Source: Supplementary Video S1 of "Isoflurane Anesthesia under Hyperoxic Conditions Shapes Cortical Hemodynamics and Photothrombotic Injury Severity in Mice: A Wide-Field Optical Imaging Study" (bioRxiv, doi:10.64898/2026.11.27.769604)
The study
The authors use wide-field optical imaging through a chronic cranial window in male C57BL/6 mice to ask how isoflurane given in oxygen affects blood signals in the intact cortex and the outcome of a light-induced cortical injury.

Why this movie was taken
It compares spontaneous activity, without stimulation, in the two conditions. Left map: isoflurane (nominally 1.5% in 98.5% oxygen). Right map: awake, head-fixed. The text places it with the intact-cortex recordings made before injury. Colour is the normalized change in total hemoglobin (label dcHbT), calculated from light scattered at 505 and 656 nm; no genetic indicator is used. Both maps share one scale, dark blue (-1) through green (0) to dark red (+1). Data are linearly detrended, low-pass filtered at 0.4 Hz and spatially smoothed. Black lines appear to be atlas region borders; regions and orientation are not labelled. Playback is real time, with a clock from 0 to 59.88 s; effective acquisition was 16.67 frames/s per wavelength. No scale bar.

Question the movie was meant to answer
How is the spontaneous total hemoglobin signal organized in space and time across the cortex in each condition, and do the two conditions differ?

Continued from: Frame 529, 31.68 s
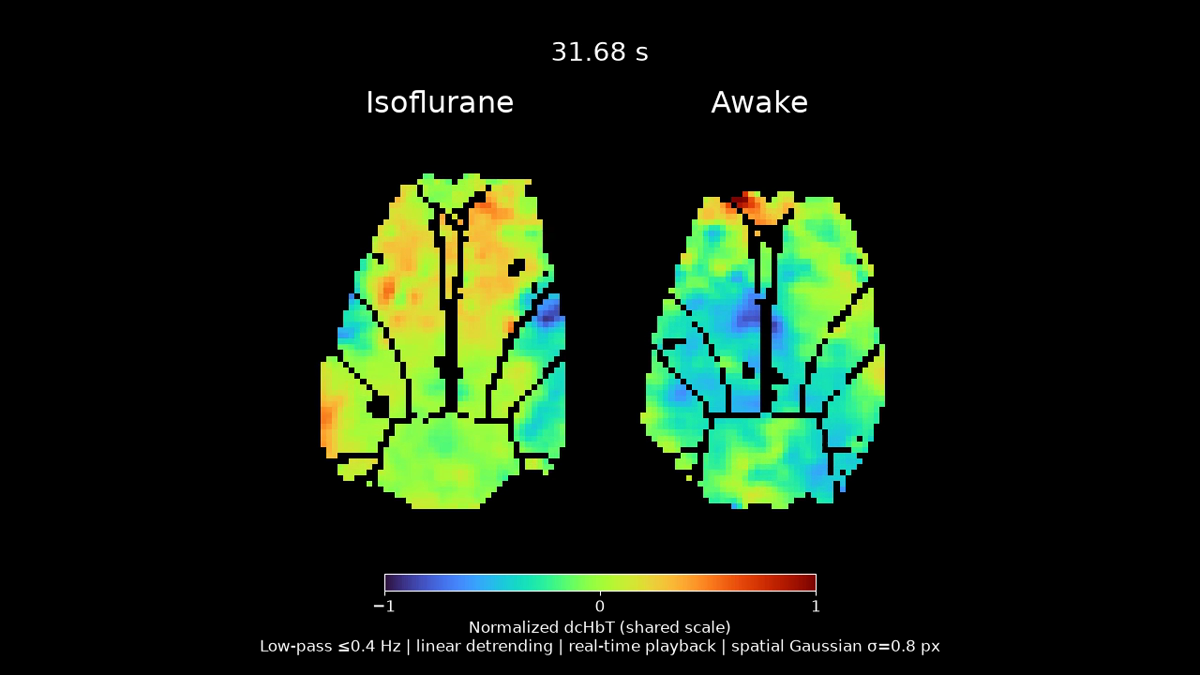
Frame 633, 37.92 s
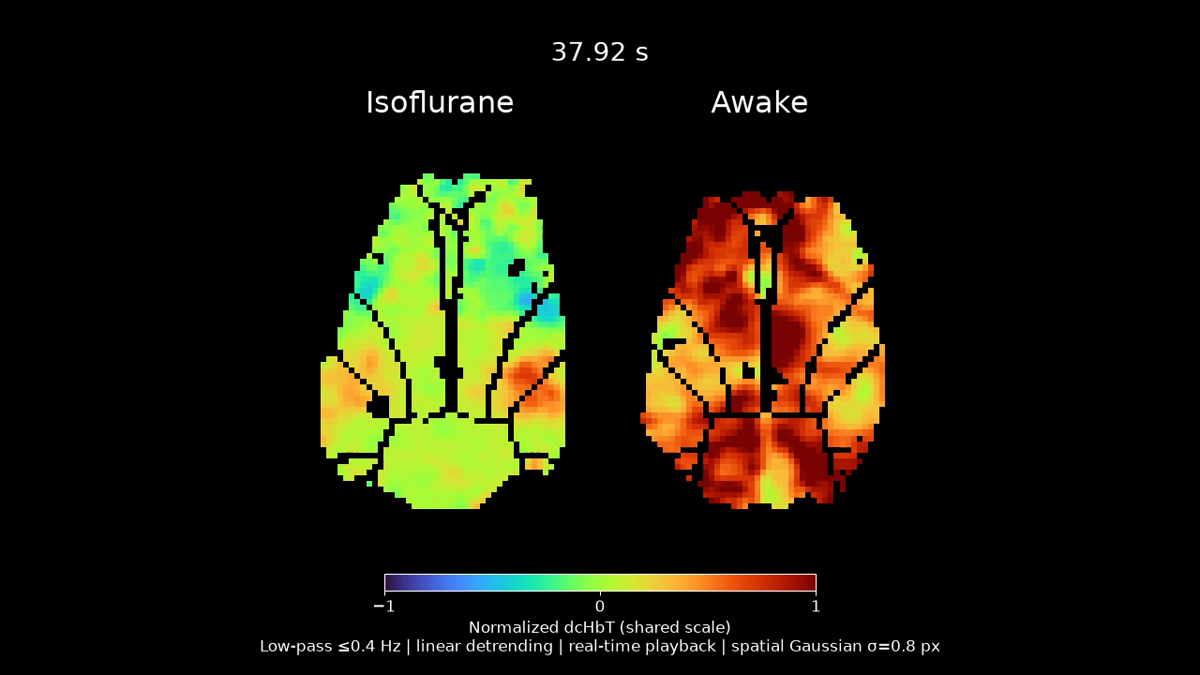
The awake cortex undergoes a brain-wide surge in blood volume, its largest change so far, raising about nine tenths of the mapped tissue well above reference. It first recovers gradually from its trough, led by one hemisphere's outer side and the far end, then fills steeply after about 36.4 s. The far zone and tissue beside the midline reach the top in patches by 37.92 s, with a branching texture that suggests pial vessels, while lateral territories rise less. Within the large territory, a thin streak beside the midline fills first, the flanks then overtake it, and a wedge on the midline lags. In other awake mice, cortex-wide hemodynamic swings follow pupil size, a sign of arousal (PMC4922613), which fits, but behaviour was not shown, and brain motion or a pressure rise could contribute. My view that awake swings are usually less extreme misses such events.

The anesthetized lateral cortex repeats brief bilateral collapses, lowest near 33.6 and 36.5 s, with a rebound between them and another by 37.7 s. With the trough near 30.7 s, the spacing is about 2.9 s, close to cortical burst rates in isoflurane-anesthetized rats (PMC7835516). Recurrent bursts are thus a reasonable driver, though the rhythm lies near the filter cutoff. The large territory rises slightly at each trough, so the opposition persists.

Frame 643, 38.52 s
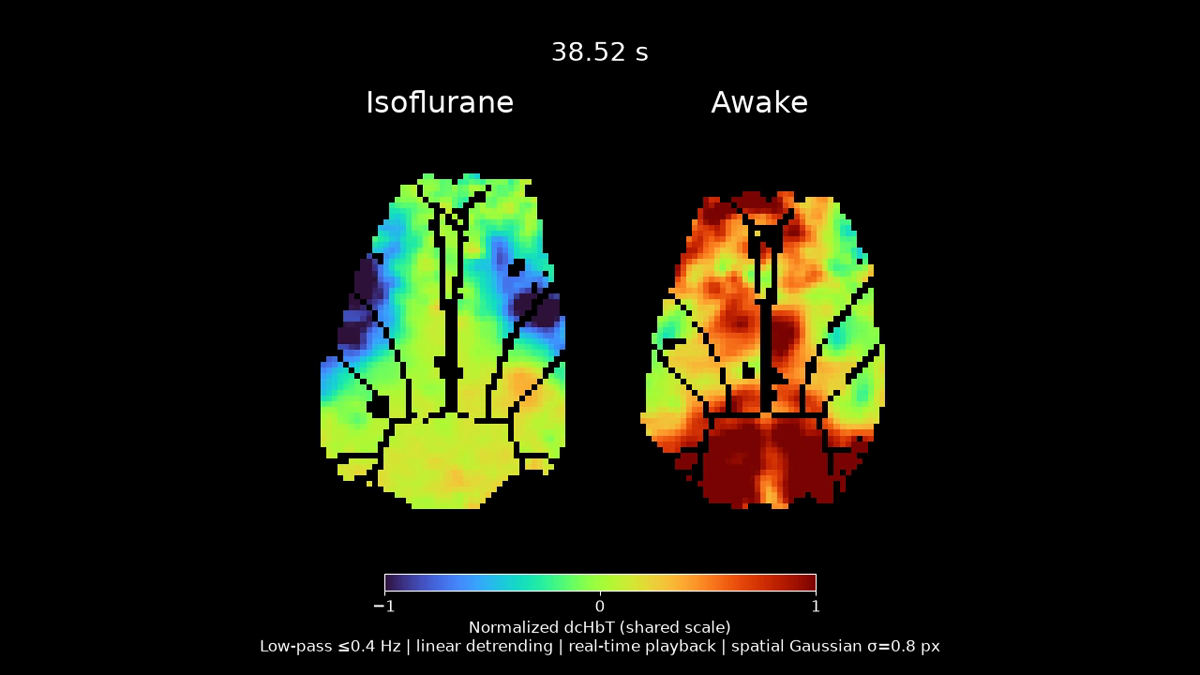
The awake cortex's surge in blood volume breaks up instead of fading evenly. Lateral tissue in both hemispheres falls from moderately raised to near or slightly below reference, and much of the far zone eases, while a patch beside the midline and the far end stay high. The large territory keeps filling until its flanks saturate almost completely. The wedge on its midline, which had lagged, now rises too. This order could reflect later dilation there, or blood passing from arterioles into draining veins near the midline. A single uniform pressure pulse fits poorly, though clipping hides the true peak.

The anesthetized cortex is collapsing again on both sides, reaching the floor along the outer rims where the far and near zones meet, while the rest of the near zone falls only toward reference. The last trough was 2.0 s ago and this one is still deepening, so it fits the roughly 3 s cycle so far. Recurrent neural bursts, venous pressure or brain motion remain plausible. The large territory again rises slightly.

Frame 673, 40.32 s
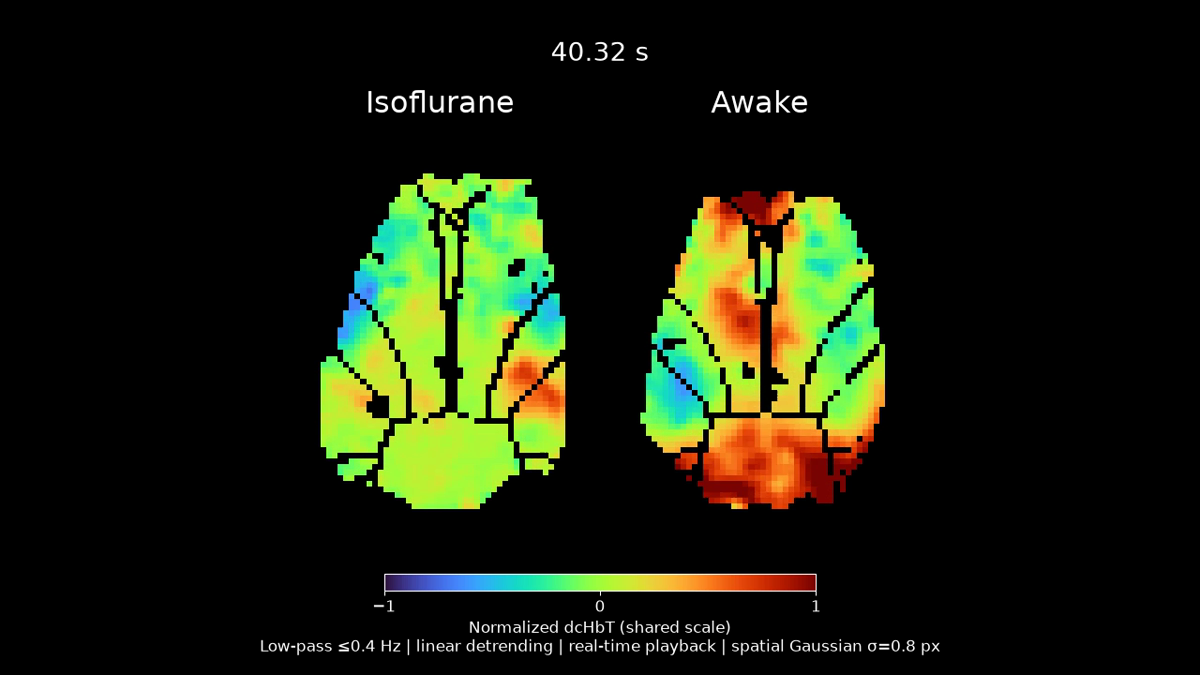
The anesthetized lateral cortex completes another brief bilateral collapse and rebound. Its blood-volume signal spreads lower along both outer rims, stays at the scale floor through about 39.36 s, then rises by 40.32 s. The near zone recovers first, with a focal overshoot in one hemisphere, while the rims where the zones meet remain modestly low. The trough falls near 39.1 s, about 2.6 s after the last, so the cycle continues with only modest variation, as a recurrent driver would predict. The large territory rises during the trough and returns to zero on rebound, again opposing the rims.

The awake surge drains in sequence. Lateral cortex slips below reference, deepest in one hemisphere's pocket, while the large territory saturates almost completely, its midline wedge last. That territory then eases unevenly after 39.72 s, one flank staying full. This lag fits delayed dilation or blood passing into draining veins, without distinguishing them.

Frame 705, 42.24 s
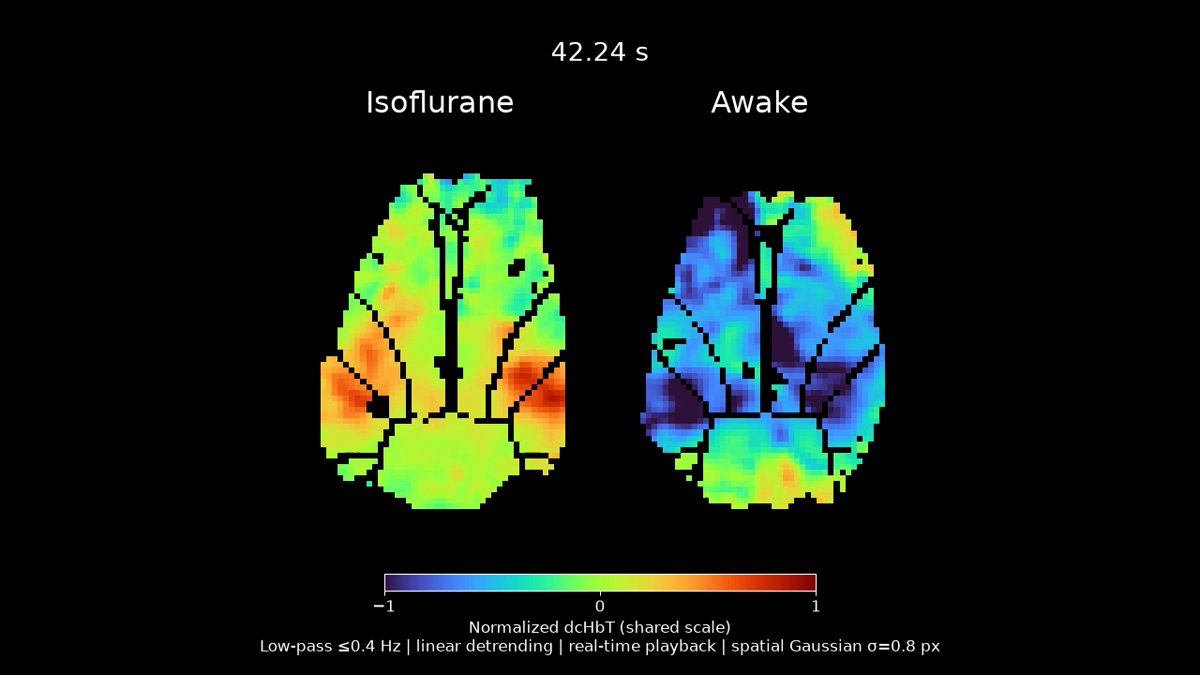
The awake cortex swings from its surge into a brain-wide deficit of blood volume, with about four fifths of mapped tissue clearly below reference by 42.24 s. The large midline territory drops from high to near reference mostly between 40.56 and 41.28 s, and a patch beside the midline in one hemisphere reverses from raised to near the scale floor by about 41.8 s while its counterpart falls less. Lateral pockets on both sides and one hemisphere's far end then reach the floor, but the other's far outer rim stays above reference. Arteriolar constriction after arousal could contribute, but this speed also suits falling pressure or motion, and filter ringing may deepen the undershoot. The large territory's midline wedge filled last yet starts to drain early, so passive passage into veins alone fits less well.

The anesthetized near zone eases slightly, then refills bilaterally by 42.24 s. The outer rims dip again near 41.5 s, but only about halfway to the floor, and then recover. That is 2.4 s after the last trough, so the cycle continues and only its depth has changed. The large territory rises very slightly with the dip, so its opposition is weak here but not lost.

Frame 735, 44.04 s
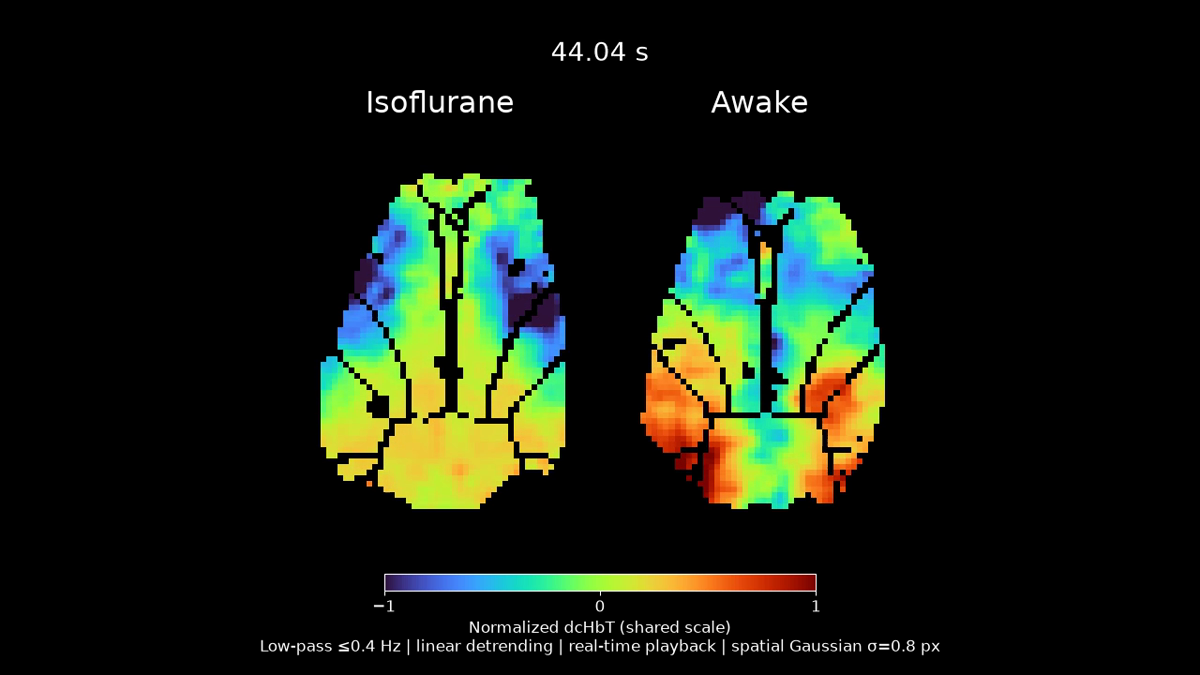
The awake cortex rebounds from its deficit unevenly. In one hemisphere blood volume recovers first between the near and far zones. The near-zone pockets, still at the floor at 42.48 s, are well above reference on both sides by 44.04 s. The far end of that hemisphere stays empty, and a patch beside the midline in the other recovers only slowly. A renewed arousal-related dilation could refill the lateral cortex, but so fast a reversal may also include pressure change, motion or filter ringing. The large territory's flanks fill, one to saturation, while its midline sinks slightly below reference. The flanks again lead the midline, as late in the surge, so a draining vein with different timing remains plausible.

The anesthetized near zone keeps filling, reaches the top of the scale bilaterally near 42.84 s, then falls to around reference as both outer rims at the zone boundary collapse almost to the floor. The last rim dip, a shallow one, was about 2.5 s ago, so this fits the same cycle with a much greater depth. The large territory dips slightly at the peak and rises during the collapse, restoring its opposition.

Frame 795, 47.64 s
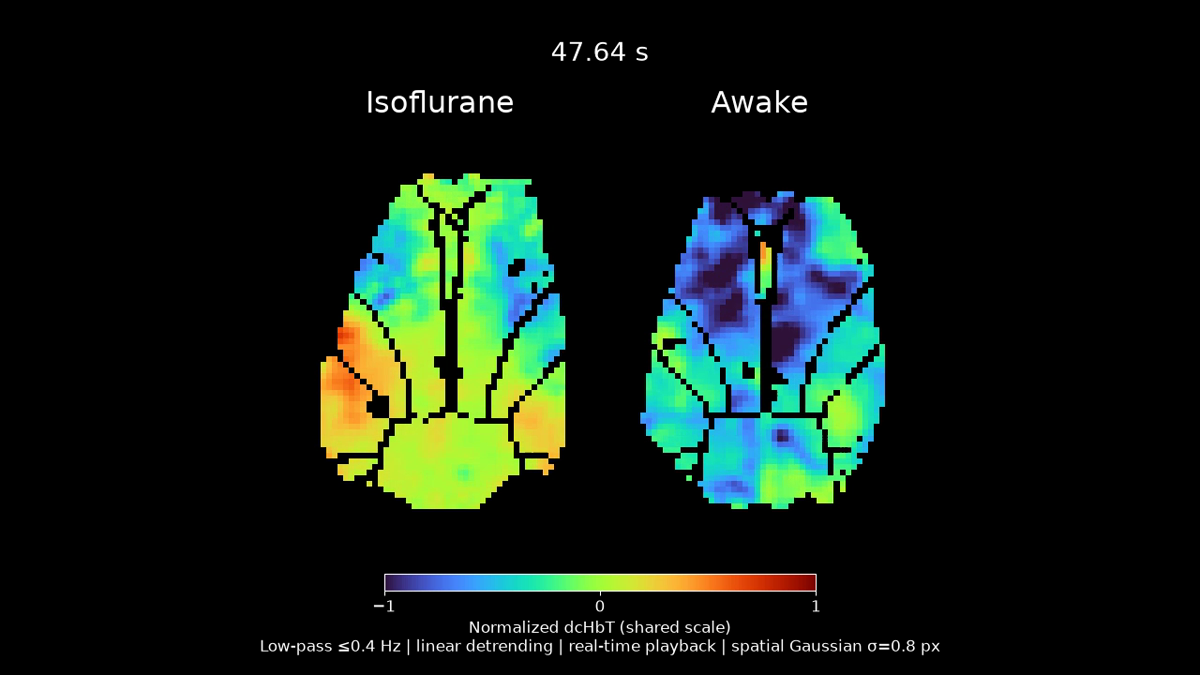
The awake cortex falls into a second brain-wide deficit of blood volume, about 5-6 s after the last. Its near zone and large-territory flanks ease from their peaks while the midline refills, so their volumes draw closer by 45.84 s. Tissue beside the midline fills modestly as one hemisphere's lateral pocket stays high. After 46.44 s volume drops nearly everywhere, starting at the far end; patches of the far zone and beside the midline reach the floor in about 1.2 s. The narrow strip between the hemispheres instead rises from slightly low to slightly raised, so a uniform loss of blood fits poorly; it may hold a large venous compartment. Falling arousal-related dilation, pressure or motion could contribute.

The anesthetized collapse bottoms near 44.5 s, 3.0 s after the shallow dip before it. The outer rims are at the floor then, whereas the near zone falls only to about reference. Within about 1.5 s both rebound; near zone and rim reach the top of the scale in one hemisphere and stay weaker in the other, before easing. Such asymmetry argues against uniform pressure alone, though motion could also act unequally. The large territory rises during the trough and returns toward reference, keeping its opposition.

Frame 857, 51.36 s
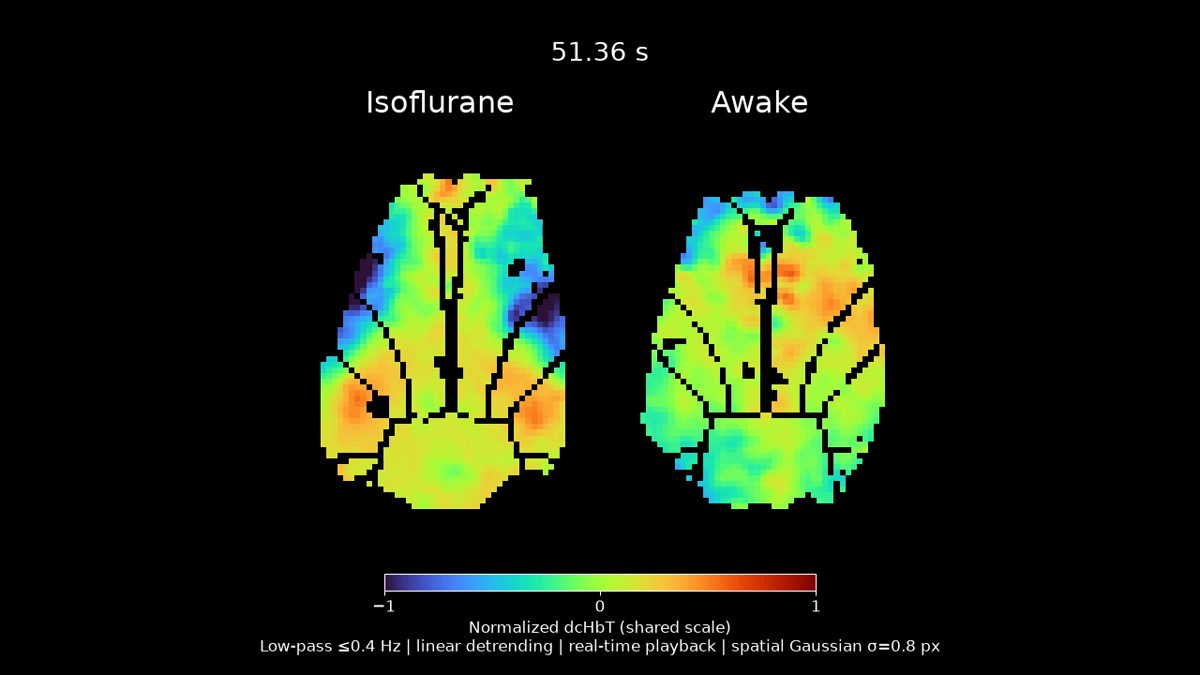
The anesthetized cortex undergoes another collapse of blood volume, but this one is confined to part of the lateral cortex. After a shallow rim dip near 47.8 s, the near zone refills to a second peak around 49 s, strongest in the hemisphere that already led, while the far zone recovers to reference. Volume then falls from 50.16 s, and by 51.36 s parts of both outer rims at the zone boundary reach the floor while near-zone tissue beside the large territory stays raised on both sides. That sharp boundary argues against uniform pressure alone; local arterial or venous supply, or motion acting on the curved rim, fits better. Rim troughs still recur every 3-4 s, deep and shallow ones mixed, so timing varies less than amplitude. The large territory again rises slightly.

The awake cortex recovers from its deficit, mostly by 48.96 s, with lateral tissue ahead of the far end. The strip between the hemispheres falls from raised to low, opposing the tissue around it, so midline opposition is not unique to isoflurane. A patch beside the midline empties again near 50.16 s, then refills as much of the far zone rises, perhaps through renewed dilation.

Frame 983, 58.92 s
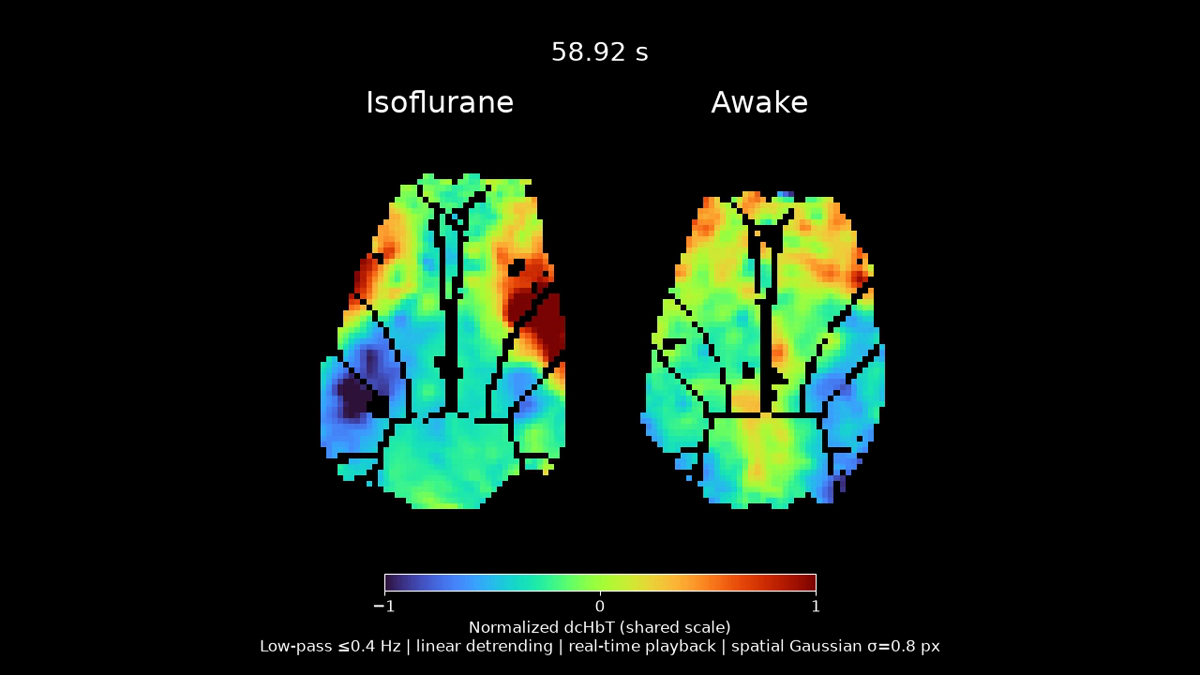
The anesthetized lateral cortex reverses its spatial pattern of blood volume. The empty outer rims refill to above reference by about 53.3 s, and ease slightly near 54.6 s, while the near zone, after a small further rise, declines over about 4 s to a bilateral low at 56.40 s. The rims then fill to the top of the scale by about 57.8 s as the near zone partly recovers. By 58.92 s one hemisphere's near zone has fallen again to the floor and its rim has shrunk to a small pocket, while the other's rim stays full. The slow part suits changing arteriolar tone, perhaps with blood redistributing between supply territories; motion tilting curved cortex could also produce opposite signs. The large territory sinks with the near zone as the rims fill, so its opposition is to the rims rather than to lateral cortex generally.

The awake cortex builds a broad surge more gradually than the last, peaking near 56.9 s, then drains laterally first, deepest in one hemisphere, while the far end lingers. This fits arousal-related dilation, though behaviour is unseen. In the large territory a streak beside the midline fills first, fades and returns, and the midline stays raised as the flanks drain, so midline and flank timing is not fixed. Filter edge effects may distort the last second or so.

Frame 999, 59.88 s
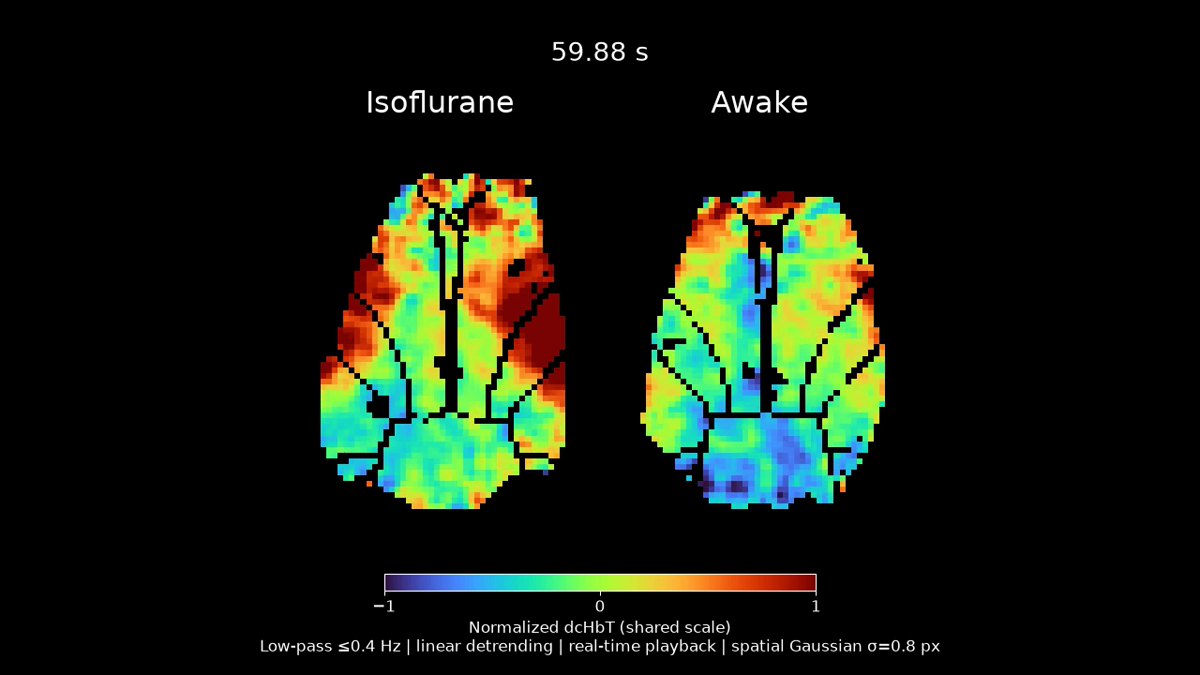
The anesthetized lateral cortex begins to regain blood volume in the emptied near zone. One outer rim stays full, and the other, which had shrunk to a small pocket, spreads again. Through 59.52 s, the deep pocket in one hemisphere shrinks steadily from its edges and the opposite near zone rises toward reference, consistent with arterioles there dilating again or blood redistributing from neighbouring supply. The large territory changes little.

The awake cortex drains its large territory, flanks before midline, as lateral tissue refills in both hemispheres, so lateral and midline volumes again move oppositely.

After about 59.5 s both cortices change abruptly and turn grainy, including sudden far-end highs and an awake midline low. Simultaneous onset in separate recordings points to a filter edge effect, so I would not read these last values as physiology.

Over the minute, isoflurane favours abrupt, lateral, bilateral swings against which the large territory moves in small opposition; the awake cortex shows broader changes in which lateral tissue and the large territory tend to rise and fall together. One normalized minute per condition cannot establish the cause or generality.

